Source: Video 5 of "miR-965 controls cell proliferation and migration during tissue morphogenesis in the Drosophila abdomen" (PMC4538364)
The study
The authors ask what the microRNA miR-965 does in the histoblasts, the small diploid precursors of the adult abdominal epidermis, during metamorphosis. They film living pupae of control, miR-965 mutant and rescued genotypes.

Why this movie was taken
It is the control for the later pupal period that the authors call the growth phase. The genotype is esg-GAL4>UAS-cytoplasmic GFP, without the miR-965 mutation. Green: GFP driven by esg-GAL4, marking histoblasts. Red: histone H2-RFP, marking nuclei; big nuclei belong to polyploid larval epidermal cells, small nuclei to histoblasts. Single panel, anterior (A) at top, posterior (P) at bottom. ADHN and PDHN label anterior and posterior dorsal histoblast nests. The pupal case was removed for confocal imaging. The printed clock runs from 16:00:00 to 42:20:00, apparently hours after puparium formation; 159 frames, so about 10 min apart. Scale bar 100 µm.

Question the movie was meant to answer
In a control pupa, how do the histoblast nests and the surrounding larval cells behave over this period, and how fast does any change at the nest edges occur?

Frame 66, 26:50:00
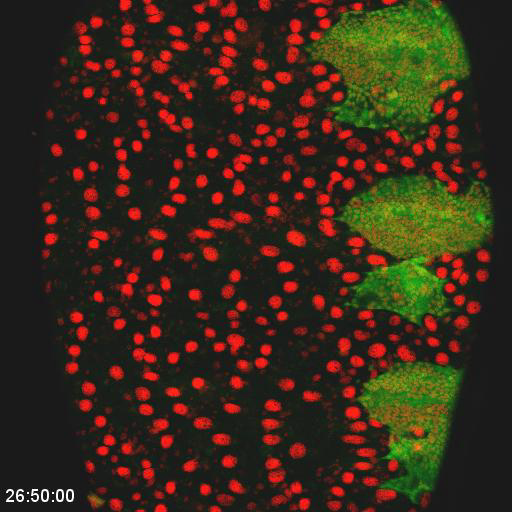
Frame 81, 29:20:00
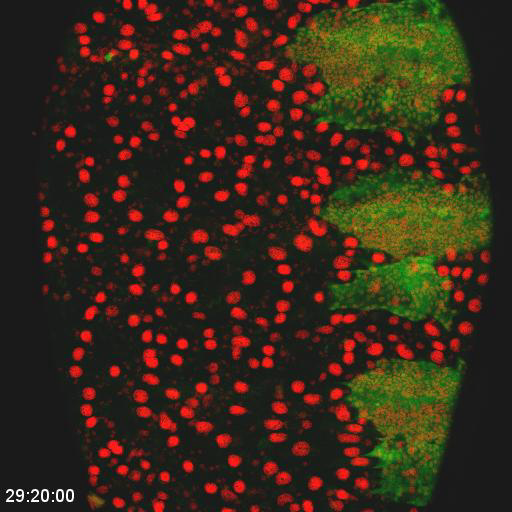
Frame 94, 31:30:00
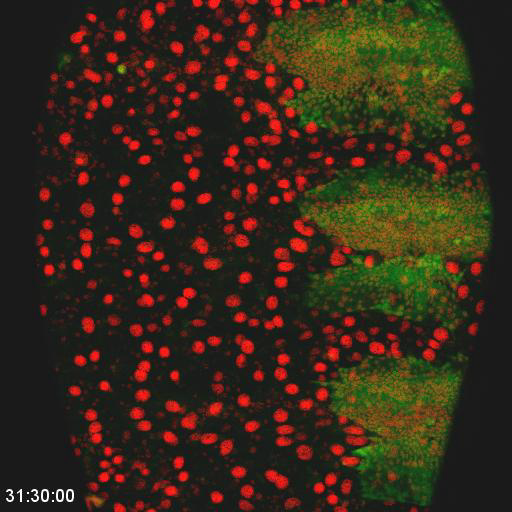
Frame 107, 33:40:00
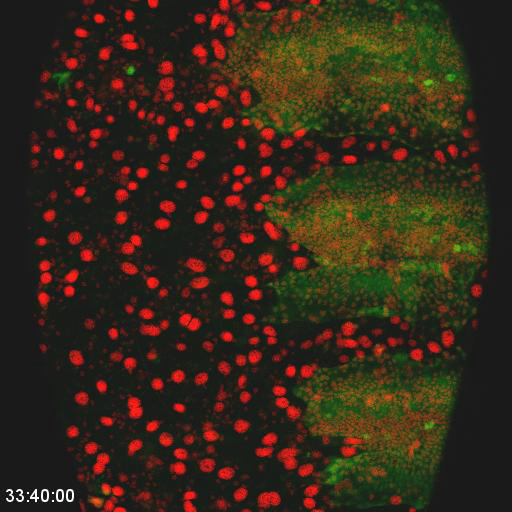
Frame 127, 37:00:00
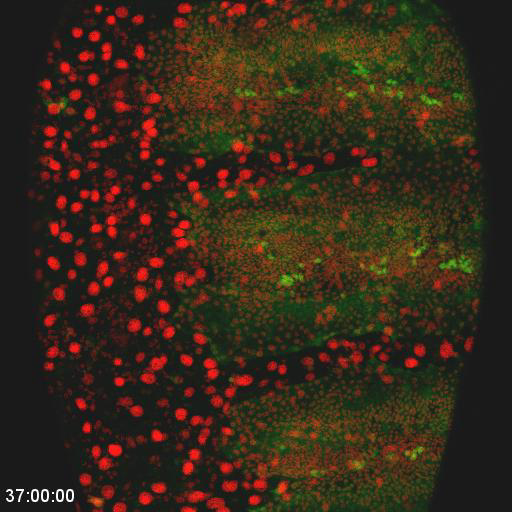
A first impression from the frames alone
Regional packing: dense small nuclei in the ADHN core and dorsal tip, sparse nuclei in the PDHN and along belt-facing rims. Frames: from about 25 h the leading and peripheral PDHN cells have separated, distinct nuclei and patchy GFP, whereas the ADHN remains densely packed out to its midline-facing tip. The second ADHN's anterior rim also has few nuclei from about 29 h. After fusion, dense mid-segment bands alternate with sparser bands. Inference: histoblasts may expand by different means in different places, spreading and flattening at posterior and belt-facing edges, and proliferating or advancing as a crowded sheet at the dorsal tip. Compartment identity could set this. Depth and surface curvature may contribute.

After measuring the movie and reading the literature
Adult skin precursors thin out at nest edges
In one filmed fly pupa, nuclei of the cells that build the adult abdominal skin stayed crowded in the centres of the two front patches counted but became more widely spaced in both rear patches counted and along the one front rim counted, resembling a published pattern of larger cells at patch edges.

First, what is untested: no cell area, height, division rate or compartment marker could be measured here. The movie is a 2D projection, core nuclei are unresolved, and my segmentation of the one membrane movie failed and partly read the opposite order.

Adult abdominal epidermis grows from small histoblast nests spreading among large larval cells. The first reader saw crowded nuclei in anterior nests (ADHN) and sparse ones in posterior nests (PDHN) and on the rim facing the belt of larval cells.

In this one pupa that spacing difference is there. From 19 h to 31:40 h, small-nucleus density fell in 2 of 2 PDHNs counted (3.03 to 1.96 and 2.83 to 2.09 per 100 px2), while 2 of 2 ADHN cores stayed between 3.05 and 4.05. The one ADHN rim counted ended at 1.67, after a rise to 3.05 at 22:40 h. Profiles along the body axis show sparse-dense-sparse order. A synthetic test showed the counter under-reads crowded tissue. The one dorsal tip counted is noisy and falls to 2.32, so dense packing out to the tip is not upheld throughout.

Repeats are weak. In the rescue pupa (Video 7) red signal is strongly banded, but counts differ little. In Video 11 rim cells look larger by eye only. Focus or curvature is disfavoured as sole cause, since the contrast runs along the body axis with strong green in the PDHN and sharp neighbouring larval nuclei, but it is not excluded.

My inference, at about 60%, is that cells next to larval cells spread wider and that the small PDHN is mostly edge. Compartment identity alone fits less well, because one anterior rim is just as sparse. Whether regions differ in division or spreading cannot be told.

The source paper's text, Figure 3 and Figure 5-figure supplement 4 measure expansion and do not discuss packing; the speed plot, Figure 3-figure supplement 1, was known only by caption. PMC8967408, opened in passages, already states that peripheral cells of the anterior nest have larger apical area than central ones and finds growth mainly by division. What remains is a PDHN-versus-ADHN difference and a denser tip, which its unseen heat map may show. This is a small extension of a known pattern, scored low.

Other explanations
1. Compartment identity (posterior cells intrinsically larger or dividing less): about 15% as main cause, and could add to the edge effect. For: the fall begins near the ADHN/PDHN junction. Against: the one ADHN anterior rim counted is as sparse. Untested: no engrailed marker.
2. Depth, curvature or focus: about 15% as main cause. For: red intensity falls with count; Video 7 shows red banding with little count difference, as depth or histone level would give. Against: the contrast runs along AP at matched lateral position, green is strong in the PDHN, neighbouring larval nuclei are sharp. No z data, so not excluded.
3. Starting number: PDHN begin with about 5 cells v about 18 (PMC2672598). Explains small size, not by itself the later fall; about 5%.
4. Counter or compression error: about 5% as main cause. It under-reads crowded areas, which works against the contrast, but loss of faint nuclei in rims could add to it.
5. Other H2-RFP nuclei beneath the mid-segment epidermis raising core counts: not excluded.

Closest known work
PMC8967408 (opened, keyword passages) is nearest: same tissue, 16-33 h, cell-area heat maps of anterior and posterior nests (Fig 1E), the statement that peripheral cells of the anterior nest have larger apical area than central ones, the larval-cell interface suggested as cause, growth mainly by division. What is left as new: only a posterior-versus-anterior nest difference and a denser dorsal tip, which I did not find in its text; I could not view its heat map, which may show both.
PMC2672598 (opened): PDHN about 5 cells, ADHN about 18 at the start; constant cell size after the fast divisions; no regional packing found.
PMC7729853 (opened): Toll-1 and engrailed at the AP boundary; no A/P cell-size comparison found.
PMC3314956 (opened): migration and shape change of larval cells near segment borders; not histoblast density.
PMC9554717 (opened): Dachsous gradients in pupal A and P; no packing comparison found.
Prat-Rojo 2020 and Bischoff & Cseresnyes 2009 are cited in PMC8967408 but were not opened.

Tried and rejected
Watershed of membranes in Video 11: the maps did not show small core cells against large rim cells; at f35 the anterior band around y 100-150 read as small areas and part of the core as large, opposite to the visual impression. Overlay shows dense core cells merged, so I treat it as a failed test, not as support. First peak detector fired on background; replaced by a masked, calibrated one. Whole-nest totals to separate division from spreading: unusable because nests merge from f28 and cores saturate. Some zoom windows in a check were misplaced and unused. Red intensity alone: support only, as it depends on depth and histone level.

